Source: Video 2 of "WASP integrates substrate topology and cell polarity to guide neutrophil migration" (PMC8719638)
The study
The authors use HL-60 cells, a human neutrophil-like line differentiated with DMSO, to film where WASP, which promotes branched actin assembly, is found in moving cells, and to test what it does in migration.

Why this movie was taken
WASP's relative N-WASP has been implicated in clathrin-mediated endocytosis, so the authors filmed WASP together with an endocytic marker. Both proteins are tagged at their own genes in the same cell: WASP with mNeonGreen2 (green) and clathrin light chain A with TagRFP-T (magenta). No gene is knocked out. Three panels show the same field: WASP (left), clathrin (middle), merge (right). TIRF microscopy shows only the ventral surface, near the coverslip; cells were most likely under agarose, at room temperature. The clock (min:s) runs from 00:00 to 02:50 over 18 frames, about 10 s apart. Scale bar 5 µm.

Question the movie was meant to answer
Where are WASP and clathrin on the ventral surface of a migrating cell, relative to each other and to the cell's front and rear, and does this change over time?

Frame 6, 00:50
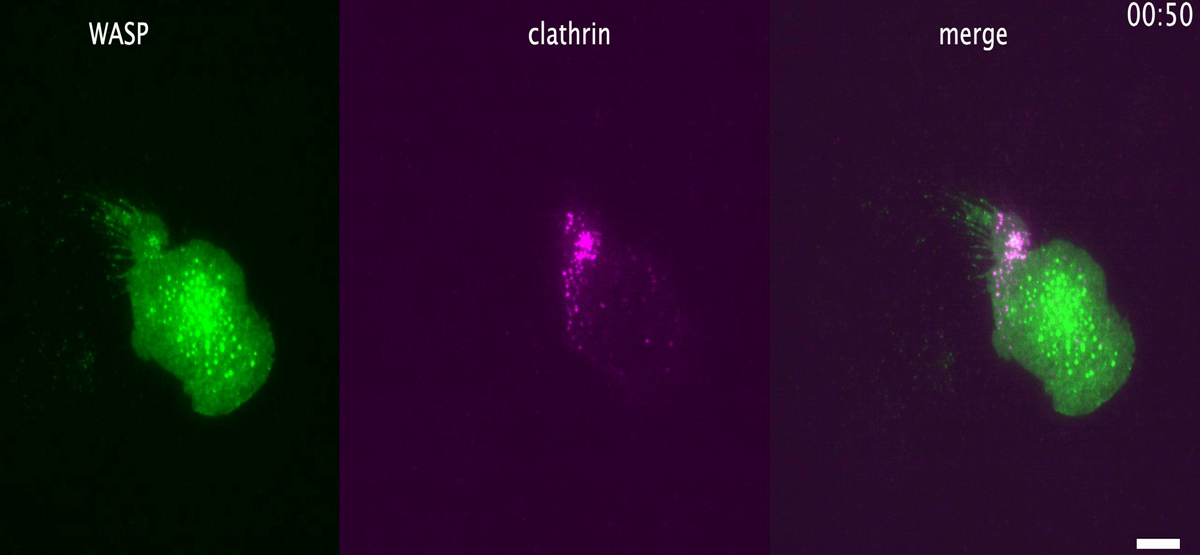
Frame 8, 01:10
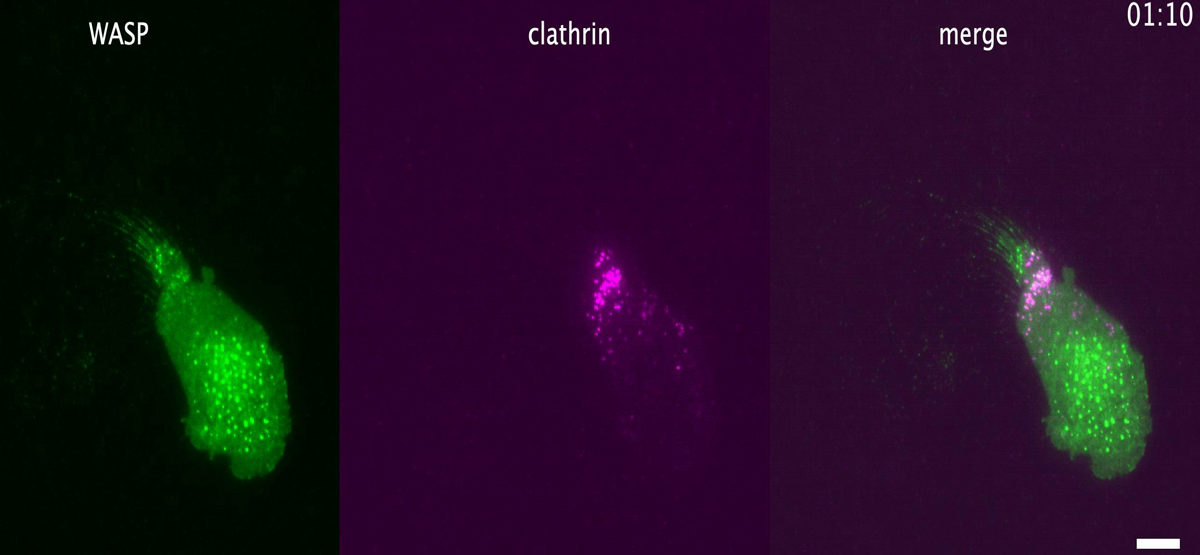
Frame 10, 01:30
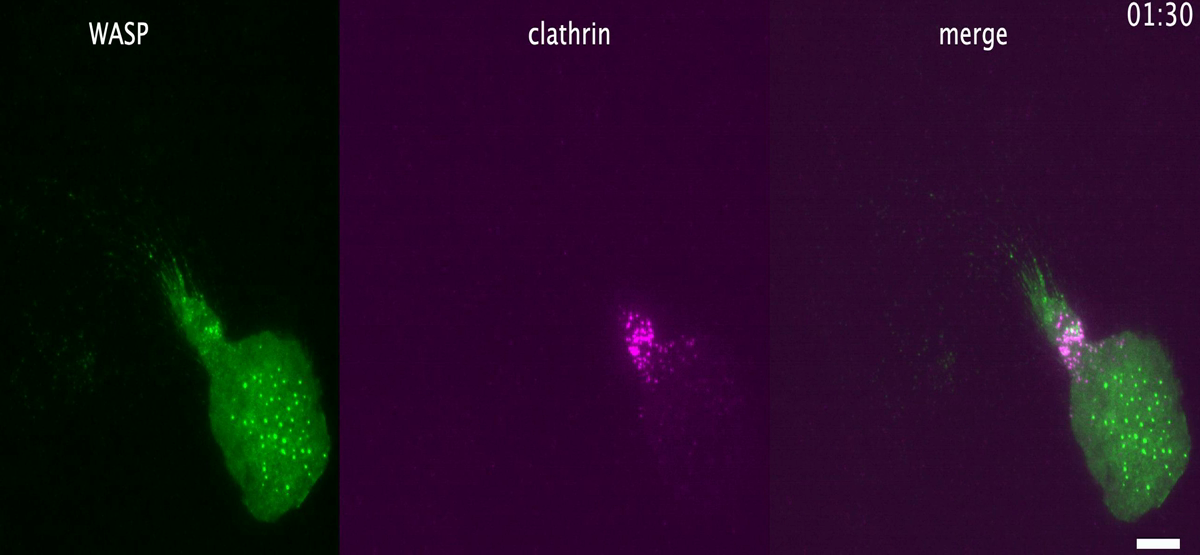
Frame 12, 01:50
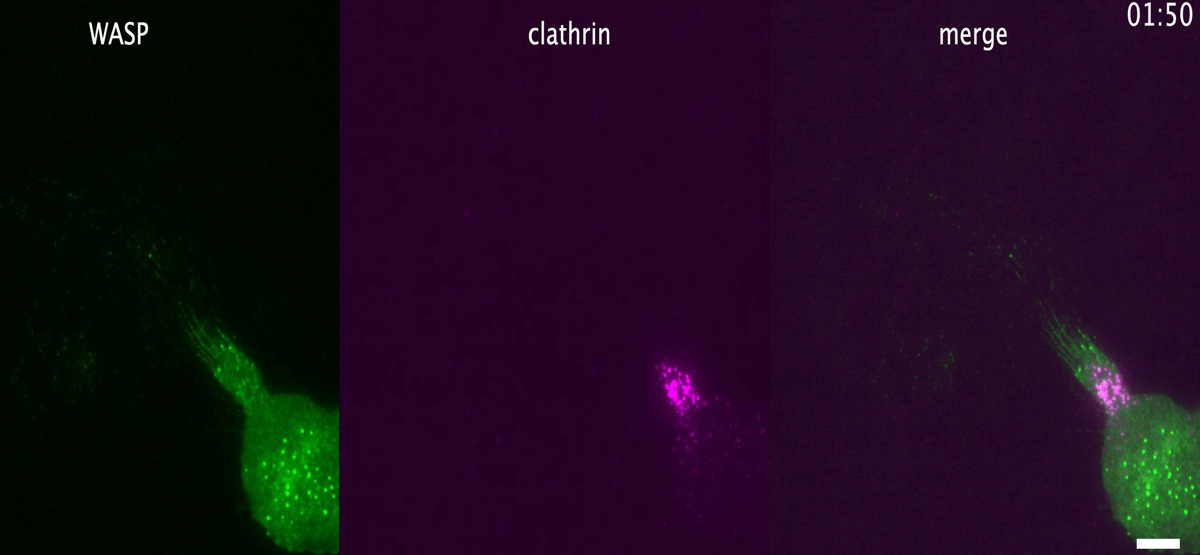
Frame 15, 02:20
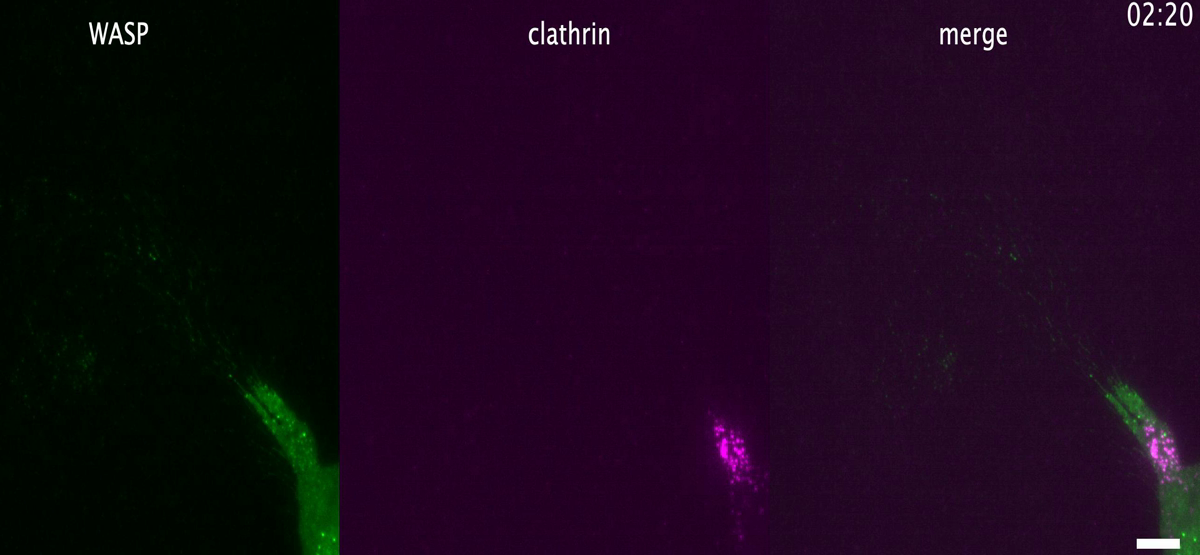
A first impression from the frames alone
WASP puncta fixed to the substrate go out at a boundary that travels with the cell, leaving a silent zone between the front field and the tail puncta. Seen: from about 01:10 to 01:50 a band several micrometres deep at the rear of the body has smooth diffuse WASP but almost no bright puncta, while puncta lie ahead of it and distinct WASP puncta reappear behind it in the tail. The band advances with the body although persisting puncta stay fixed on the substrate. Inference: disassembly may be gated by position along the polarity axis (loss of active Cdc42 or phosphoinositide, rear RhoA/myosin, or the ventral membrane lifting slightly) rather than by punctum age alone. A simple front-to-rear gradient would not predict puncta returning in the tail, so tail puncta may be a different class.

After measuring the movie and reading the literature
WASP spots vanish halfway along the moving cell
In one filmed cell, spots of the actin regulator WASP stay still on the glass while the cell crawls over them and disappear according to where the cell is rather than how old they are, leaving a bare strip ahead of a spotted tail, as the source paper already largely reports.

A crawling neutrophil-like cell carries bright WASP spots on its underside. The first reader saw them go out at a boundary that moves with the cell, leaving a quiet strip before the tail.

Tests that could not be run come first: no membrane marker or active-Cdc42 reporter was filmed in this cell, so the cause here is inferred.

The strip is real. In frames 8-13 it held 3 bright spots in about 197 µm², at most 2 in each of 6 frames, while the region ahead held 161 in about 515 µm² and the tail 47. It was weaker before that: 22 spots in frames 3-7. A lower threshold makes it sparse rather than empty, and diffuse WASP is not lost there. The rear edge of the front field stayed 6.1-6.9 µm ahead of the neck in 5 of 6 frames while both advanced.

Position, not age, goes with loss in this cell. Among newly seen spots, 107 of 138 far from the neck survived 10 s, against 5 of 22 near it; spots 10 s old show the same. Over 473 intervals distance has a strong effect and age none detectable. Video 1 is less helpful: position has a small effect there, and older spots are lost less.

A bare rear body is visible in 3 of 4 other movies, though not at all times. Spots returning in the tail are clear in only 2 of 4 cells, so the full three-zone pattern is not general.

The paper already has this. It reports stationary spots in the front half 'and to a lesser extent the uropod', maps disappearance over more than 650 puncta in 26 cells (84% gone by half the cell length), finds position a better guide than duration, and links the zone to Cdc42 with null cells. Beads still indent the rear membrane without WASP and regain it when front signals return. These weaken age and membrane lifting. Rear RhoA or myosin remains untested.

What is left is the tail. Its spots were not seen to stay put, but short life would look the same (1 of 57). Most, 38 of 52, are off clathrin spots; 14 are on them against 15% by chance, with bleed-through open. WASP at rear clathrin pits is known in Dictyostelium. A separate class is possible, not shown.

Verdict: observation confirmed, position gating supported in one cell, mechanism and tail class untested, main result already in the source paper; low interest.

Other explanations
1. Punctum age alone, about 3%. For: front birth links age to position. Against: at equal age, loss differs by distance (new puncta kept 107/138 far, 5/22 near); V1 loss does not rise with age; rear-born puncta live shorter, 10.6 vs 14.3 s.
2. Ventral membrane lifting slightly out of the TIRF field, about 7%. For: no membrane marker in this movie. Against: diffuse WASP in the band is at least as bright as in the tail, though cytoplasm thickness makes this weak; the paper's membrane label shows rear indentations without WASP on beads.
3. Bleaching, display or detection artefact, about 2%. Against: puncta on both sides of the band in the same frames and repeat in V1. For: the exact band density depends on threshold.
4. Rear RhoA/myosin removing WASP, about 20% as a contributor, not exclusive with the main explanation. Not tested.
5. Tail signal is clathrin bleed-through. Partial contribution possible, cannot explain most: fine-scale WASP-clathrin correlation is 0.30-0.53 in the tail, frames 1-14 (shifted -0.31 to 0.25), but 38 of 52 bright tail puncta lie away from clathrin spots, and 14 of 52 lie on them against 15% by chance. Retraction-fibre puncta have no clathrin.

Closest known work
PMC8719638 (opened, the source) is the nearest: same cell line, stationary puncta, loss near mid-cell set by position, permissive zone, uropod puncta noted. Left as new: only that tail puncta in this one cell are not mainly on clathrin and were not seen to stay on the substrate, which is too little for a claim.
PMC6926487 (opened, passages): Dictyostelium WASP puncta at clathrin pits and the cell rear, recruited without GTPase binding; a precedent for rear WASP outside the front rule; other organism, no silent band in the passages read.
PMC10881163 (opened, passages): active Cdc42 and N-WASP at the trailing edge of keratinocytes; other cell and protein.
PMC12307229 and PMC12889812 (abstract openings only): central actin pools in compressed leukocytes, the second with Cdc42 and WASP; rear loss not mentioned in what was shown.
PMC8789199 (commentary on the source): tried, not available.

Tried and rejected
Merge-panel green for WASP: contaminated by clathrin, replaced. Low threshold: texture hid the band. Non-finite outputs (correlations in a check, tail standard deviations in a check, rear-body slope): not used. Tail motion in V1 by texture matching: no valid match, so unmeasured. Low tail persistence in the main movie, 1 of 57, cannot separate moving with the cell from short life, as the neck moves 2.3-5.4 µm per frame. V1 hazard fit: did not strengthen the case, reported as against. A cleaner condition without the band was not available.

